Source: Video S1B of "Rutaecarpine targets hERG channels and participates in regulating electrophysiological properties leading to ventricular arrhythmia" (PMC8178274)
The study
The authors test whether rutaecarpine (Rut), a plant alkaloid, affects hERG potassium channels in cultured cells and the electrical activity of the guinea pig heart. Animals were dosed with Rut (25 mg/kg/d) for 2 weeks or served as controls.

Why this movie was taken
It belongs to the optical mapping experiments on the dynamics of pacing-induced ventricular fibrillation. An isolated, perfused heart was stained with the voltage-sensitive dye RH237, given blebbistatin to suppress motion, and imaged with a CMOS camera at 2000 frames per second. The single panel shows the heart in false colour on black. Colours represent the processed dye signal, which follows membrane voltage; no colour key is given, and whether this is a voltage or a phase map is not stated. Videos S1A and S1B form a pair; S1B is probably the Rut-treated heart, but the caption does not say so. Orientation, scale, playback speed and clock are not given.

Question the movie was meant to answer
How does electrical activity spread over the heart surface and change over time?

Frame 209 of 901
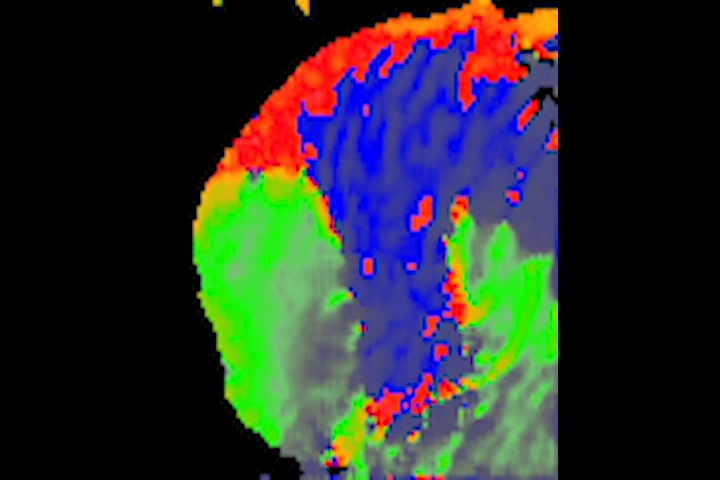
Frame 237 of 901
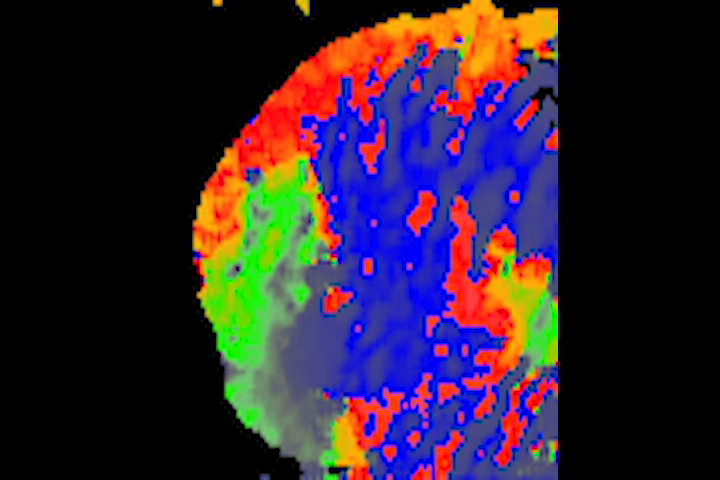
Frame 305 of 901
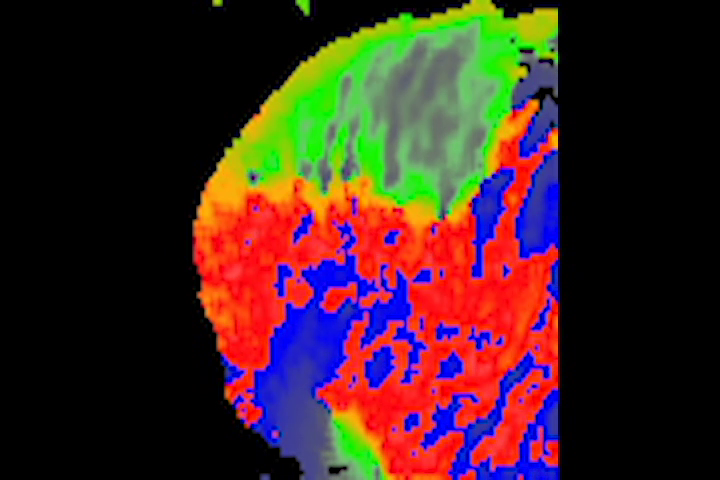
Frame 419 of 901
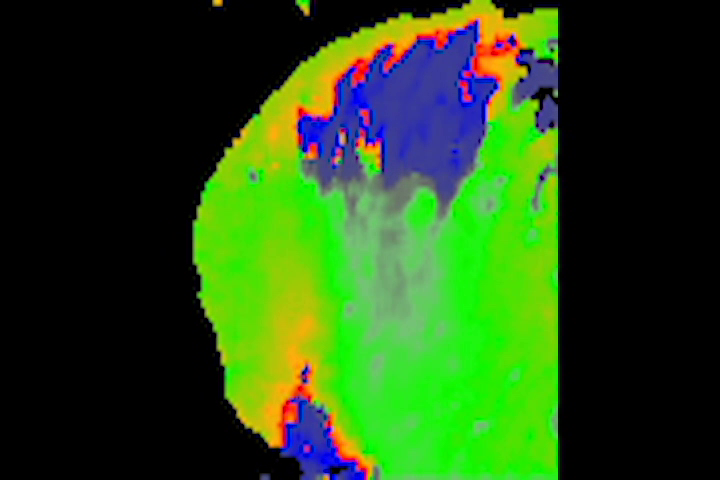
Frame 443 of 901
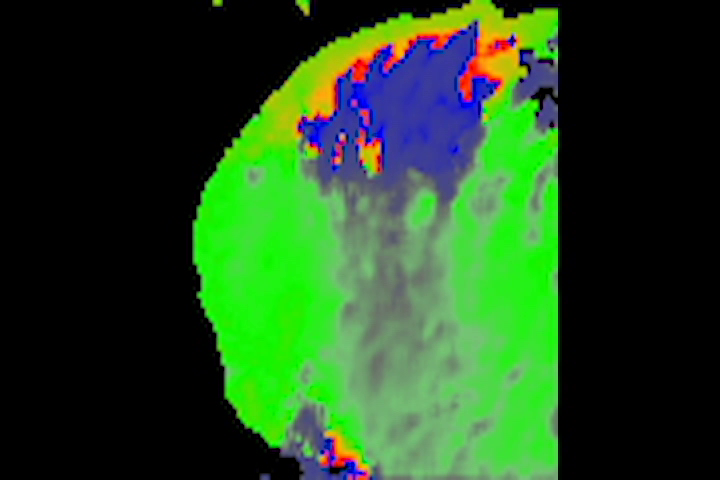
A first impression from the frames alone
The lobe moves from lagging the tongue to leading it over successive cycles. Seen: on the mid-cycle ascent the lobe is far behind the tongue at frames 78-119, less behind at 361-419, ahead of much of the tongue at 643-661, and clearly ahead at 875-901, when it is early to mid-cycle while most of the tongue is still at the cycle boundary. The outer lobe's backward slip also comes earlier. It falls within frames 237-258, 497-515 and 746-772, so two lobe cycles span at most about 535 movie frames. The far-side arc slips at about 237, 521 and 811, or about 574 for two cycles. Inference: the lobe may run at a shorter period than its neighbours, or a slow phase drift may be reorganising the order of activation. Regional frequency differences are known in fibrillation, and a faster domain can take over or cause breakup at its border. The notes record each stage but treat the lobe as a usual laggard. Three cycles are few, and baseline drift of the dye signal could also shift calculated phase.

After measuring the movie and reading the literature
One heart region cycles faster; drift exaggerates it
In one fibrillating heart a side region cycled about 6-8% faster than most of the surface over two measured intervals, so it moved earlier each beat, but signal drift roughly doubled the apparent shift and a true swap from lagging to leading is not established.

The tests that would settle this, raw dye traces over the full recording and several hearts, cannot be run. What follows concerns one heart and three cycles.

The reported change is visible. At an early-cycle colour the lobe trails the tongue by 34 frames, then leads by 8, then by 46; at grey-green it goes from 46 behind to 4 ahead. The direction is sound. A true swap is not established: with a drift-normalised marker the lobe is ahead in all three cycles, and with its late fall it is behind in all three.

Drift matters. In 517 of 730 lobe pixels the phase never goes properly round, while 348 of 400 tongue pixels go round almost three times. A review I opened says phase loops must progress around a centre. The lobe's floor and ceiling climb by about a tenth of the scale, bringing fixed colours forward about 15 frames per cycle by my estimate. Accordingly the interval is 227 frames by fixed colour, 250-254 after normalisation and 264 by the backward slip.

Yet a shorter local period survives. By derivative autocorrelation, 569 of 598 lobe pixels have a shorter period than the tongue median. Among properly winding pixels the lobe has 260 frames against 282 elsewhere; among non-winding ones, 266 against 298. So the first reader's inference of a shorter period is supported for this stretch, at about 6-8%. Simulations of drift with equal periods did not reproduce the whole effect, but they also disturbed slip times, so slip is not a clean clock.

The lobe is not special within this heart. Block periods range from 244 to 320 frames, the shortest lying below the lobe, and 290 of 978 block pairs shift by at least 50 frames over two cycles. In the control movie 0 of 406 pairs do so. Regions there do swap order, but alternately. My first draft called the two hearts comparable; this test went against it. One heart per group says nothing about the drug.

The paper reports no regional period or progressive lag. Fig 7C shows the lobe out of step without comment. The nearest opened paper, PMC7069398, maps several frequencies within fibrillating ventricles, so this is a new instance of a known kind.

Seen: the shift and the shorter period over two intervals. Inferred: that drift about doubles the visible change. Untested: cause, persistence, and any takeover of neighbouring tissue by a faster domain.

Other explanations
1. All artefact, equal true periods: about 0.15. For: non-winding lobe, rising floor, two-valued first frame. Against: the gap persists in winding pixels and in non-winding pixels compared with non-winding pixels, and after quadratic detrending (lobe 258-260, tongue 276-284).

2. A stable faster domain or driver in the lobe: about 0.2. For: steady shift, spatially coherent short periods. Against: only two intervals; the shortest block (244) lies at the bottom below the lobe, so the lobe is part of a gradient rather than its centre; take-over or border breakup not tested. The test needed, dominant frequency over the whole raw recording, cannot be run.

3. Drift of the dye baseline and local period covary because of something physical (residual motion, uneven dye). Not tested; included in the remaining doubt.

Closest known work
Nearest opened: PMC7069398, rat and human VF optical mapping with per-pixel dominant-frequency maps and a frequency dominance index. Same: several frequencies coexist in one fibrillating ventricle. Differs: other species; I saw no progressive lag between regions in the passages read. Left as new: only this instance in one Rut-treated guinea pig heart.

PMC6215772 (opened): review stating that phase loops must progress around a centre and that detrending is used to ensure it. Same: the condition the lobe fails. Differs: no drift-made change of regional order in the passages read.

PMC9901579 (abstract only): activation-time framework for arrhythmic optical signals. PMC3465829 (abstract only): AF frequency-mapping review. PMC8178274: source.

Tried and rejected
Fixed-colour timing as a period measure: rejected, floor drifts. Pure drift: not adopted, simulations failed to reproduce it and the gap holds in winding pixels. 'The control does the same': withdrawn after the block-pair test (0 of 406 shifts of 50 frames or more). Lobe as unique: rejected, 290 of 978 block pairs in S1B shift that much, 284 of them monotonically. Matching Fig 7C Rut panels to S1B frames: only rough, not used. A check's frame-difference step ran out of memory and was redone in a check.

